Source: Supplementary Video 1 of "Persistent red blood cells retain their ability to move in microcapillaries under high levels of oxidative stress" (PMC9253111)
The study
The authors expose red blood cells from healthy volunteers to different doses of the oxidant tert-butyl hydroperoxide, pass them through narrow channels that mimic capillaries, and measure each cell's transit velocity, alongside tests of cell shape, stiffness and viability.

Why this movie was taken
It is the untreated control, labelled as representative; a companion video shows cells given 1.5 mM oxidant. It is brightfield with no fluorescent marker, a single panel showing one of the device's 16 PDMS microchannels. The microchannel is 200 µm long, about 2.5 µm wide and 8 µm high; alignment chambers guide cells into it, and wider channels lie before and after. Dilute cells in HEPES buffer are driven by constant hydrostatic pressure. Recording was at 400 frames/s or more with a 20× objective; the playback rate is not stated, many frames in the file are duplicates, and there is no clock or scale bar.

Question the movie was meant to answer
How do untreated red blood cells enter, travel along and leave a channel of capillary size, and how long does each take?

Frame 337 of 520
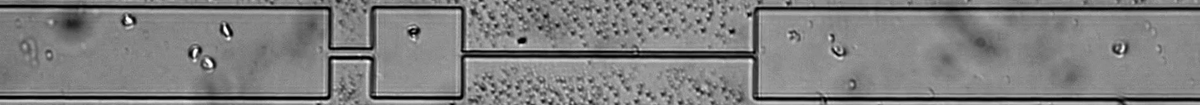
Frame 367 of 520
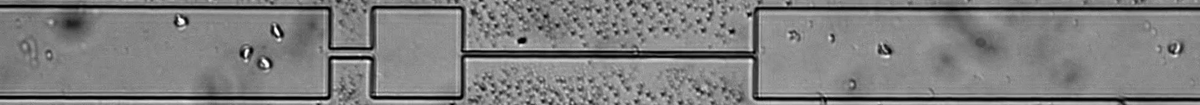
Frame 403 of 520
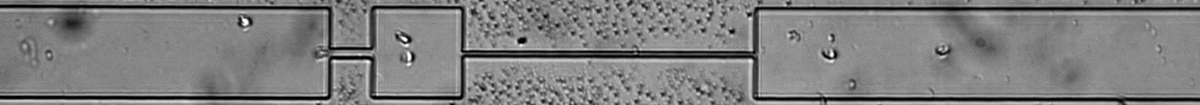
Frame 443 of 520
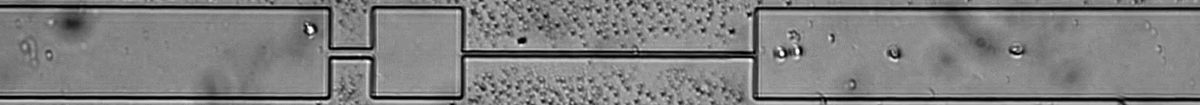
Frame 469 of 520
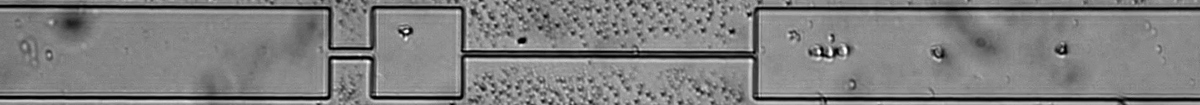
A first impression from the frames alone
A free-drifting cell speeds up and slows down by 10-20%, so wide-channel drift is not a pure flow readout. Positions estimated from the sheets put the earlier cell at about 1.0 µm per file frame in 341-385, about 1.25 in 385-430 and about 1.1 in 459-519. Over 341-430 a cell upstream holds about 1.2, so the flow itself did not rise and fall this way. The gap between the two cells widens from about 77 to 85 µm by frame 459, then closes to about 80 µm by 519. The fast cell's profile is long along the flow (415-459); when slower it is more compact or angular. Note 4 treated wide-channel drift as independent of the cell, and this weakens that. Inference: the cell turns or changes depth in a flow that is faster at mid-depth. Lateral position alone is a poor explanation because the cell stays near the midline.

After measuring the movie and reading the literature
Turning red cells drift unevenly in steady flow
In one movie of untreated red blood cells, two of the five single cells followed after a capillary-sized squeeze slowed by roughly 10-20% while they visibly changed profile, as if turning over, and the cause of the slowing, including the cell's depth, was not measured.

Depth was never imaged, and a general link between turning and speed failed: across 12 tracks, change of appearance does not predict speed variation (rho 0.13). What survives is narrower.

Red blood cells that leave a 2.5 µm slit drift down a 60 µm wide channel, and the source study uses such drift to gauge fluid speed. The reader saw one untreated cell speed up and slow down there. That is real. Tracking gives 1.04, 1.24, 1.23 and 1.13 µm per file frame over the reader's intervals, and the gap to the follower goes from 77 to 85 and back to 80 µm. Position noise is below 0.1 px, different position estimators agree, and the cell's front and rear edges are both delayed. Upstream cells held speed during the first slow-down, and no cell was in the slit during the second.

Two of five single post-exit cells have large dips, three dips in all. Each of the three contains a strong change of appearance; none of three small dips does. In three of five cells, faster appearance change accompanies lower speed beyond a shifted null; in two it does not. By eye, unblinded, the cell is a compact dark body when slow and a ring when fast. The lost distance, 3-8 µm, is not regained after the turn, so it is more than a change of outline.

Image artefacts deserve weight. A fixed dark spot upstream makes false turns and dips in all four cells crossing it, with lags of 0.4-2.2 µm. The small downstream dips, 1.4-2.3 µm, are therefore not claimed. One large dip lies on another shadow, but two other cells cross that shadow without lag. The first dip of the reader's cell is also partly shared: four single cells, a pair and a triplet are slow near the same place, 60-90 µm past the slit, and later recover.

Turning in a gap about as deep as a cell is wide is the best explanation for the three large dips, at about 70%. An edge-on disc would reach slow fluid near floor and ceiling; this is inference. Migration in depth without turning remains possible.

The practical weight is small. For this cell a 20-frame reading can err by about 13%, a 100-frame reading by about 4%, against a reported control spread of 0.076 on 0.31. The oxidant movie offers one clear pair with diverging speeds. The paper's Methods, Figs 1-2 and Supplementary Figs 1 and 3 do not show it. Tumbling in less confined channels is known (PMC10994673), so this is a new case of a known kind.

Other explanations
1) Flow change from another cell in the narrow channel: about 3%. A transit (361-371) coincides with the first minimum, but three upstream tracks do not dip before it and the one still measurable through it holds 1.20; no transit occurs at 475. Video 2 shows a true common dip. 2) Centroid error and fixed dark spots: about 5% for track 12, about 10% for track 7, whose dip (x=970-1005 px) lies on a shadow. A fixed dark spot upstream (x about 60-90 px) does produce false 'turns' and speed dips in 4 of 4 cells crossing it. Against: lag of 6 µm remains after normalisation, tracks 2 and 14 cross the same shadow with no lag (-0.3 to -1.1 µm), and track 12's dips lie at 878 and 1071 px. 3) Shared post-exit stage or channel geometry: about 20% as main cause of track 12's first dip. Four single cells (2, 7, 12, 14), a pair (4) and a triplet (15) are all slow somewhere at 855-905 px and later recover; track 12 is deepest there. Tracks 12's second dip and 7's main dip are not shared by other cells at those places. 4) Depth migration without turning, or wall contact: about 12%, not separable. 5) Lateral shift: about 3%; y moves about 2 px.

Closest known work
Nearest: PMC10994673 (opened by keyword): single red cells in less confined rectangular channels flow off-centre, tumble and rotate; unsteady cells are classed by lateral fluctuation over 5%. Same behaviour; in the passages read it gives no speed-against-turning trace. What is left as new is only that speed trace for 2 cells after a slit. PMC8700079 (by keyword): same group, same normalisation by wide-channel cell velocity; no orientation effect in the passages found. PMC2631282 (by keyword): velocity fluctuations in a 12 µm deep channel, but in dense suspensions and attributed to interactions. PMC6527678 (by keyword): sperm tumble where streamlines widen after a pinch. PMC8767062 (by keyword): flip-flopping in linear shear per its abstract; no relevant passage on translation found. PMC7303906 (by keyword): recovery after a constriction in a design that prevents rotation. PMC11480766 (by keyword): velocity, circularity and orientation at a bifurcation. That a non-spherical body's speed varies as it turns in parabolic flow is established knowledge that I did not check in a specific paper.

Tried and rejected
Rejected as main cause: camera drift, frozen frames, common flow change, centroid bias. Withdrawn from my first version: 'six cells' (they are four single cells, a pair and a triplet); the general statement that upstream cells of constant look hold constant speed (only track 8, a single cell, and track 9, a slowly rearranging pair, do; tracks 3, 6 and 11 vary more, partly over the dark spot); and any claim about the small dips. Failed proxies: extinction, x-extent, area, central brightness, darkness score. Correlations between pairs of post-exit cells are mixed (0.71, 0.50, -0.42, -0.76). Thresholds in the event test (prominence 0.06, large versus small dips) were set by me after seeing the traces. Speeds stay per file frame because playback rate is unknown.

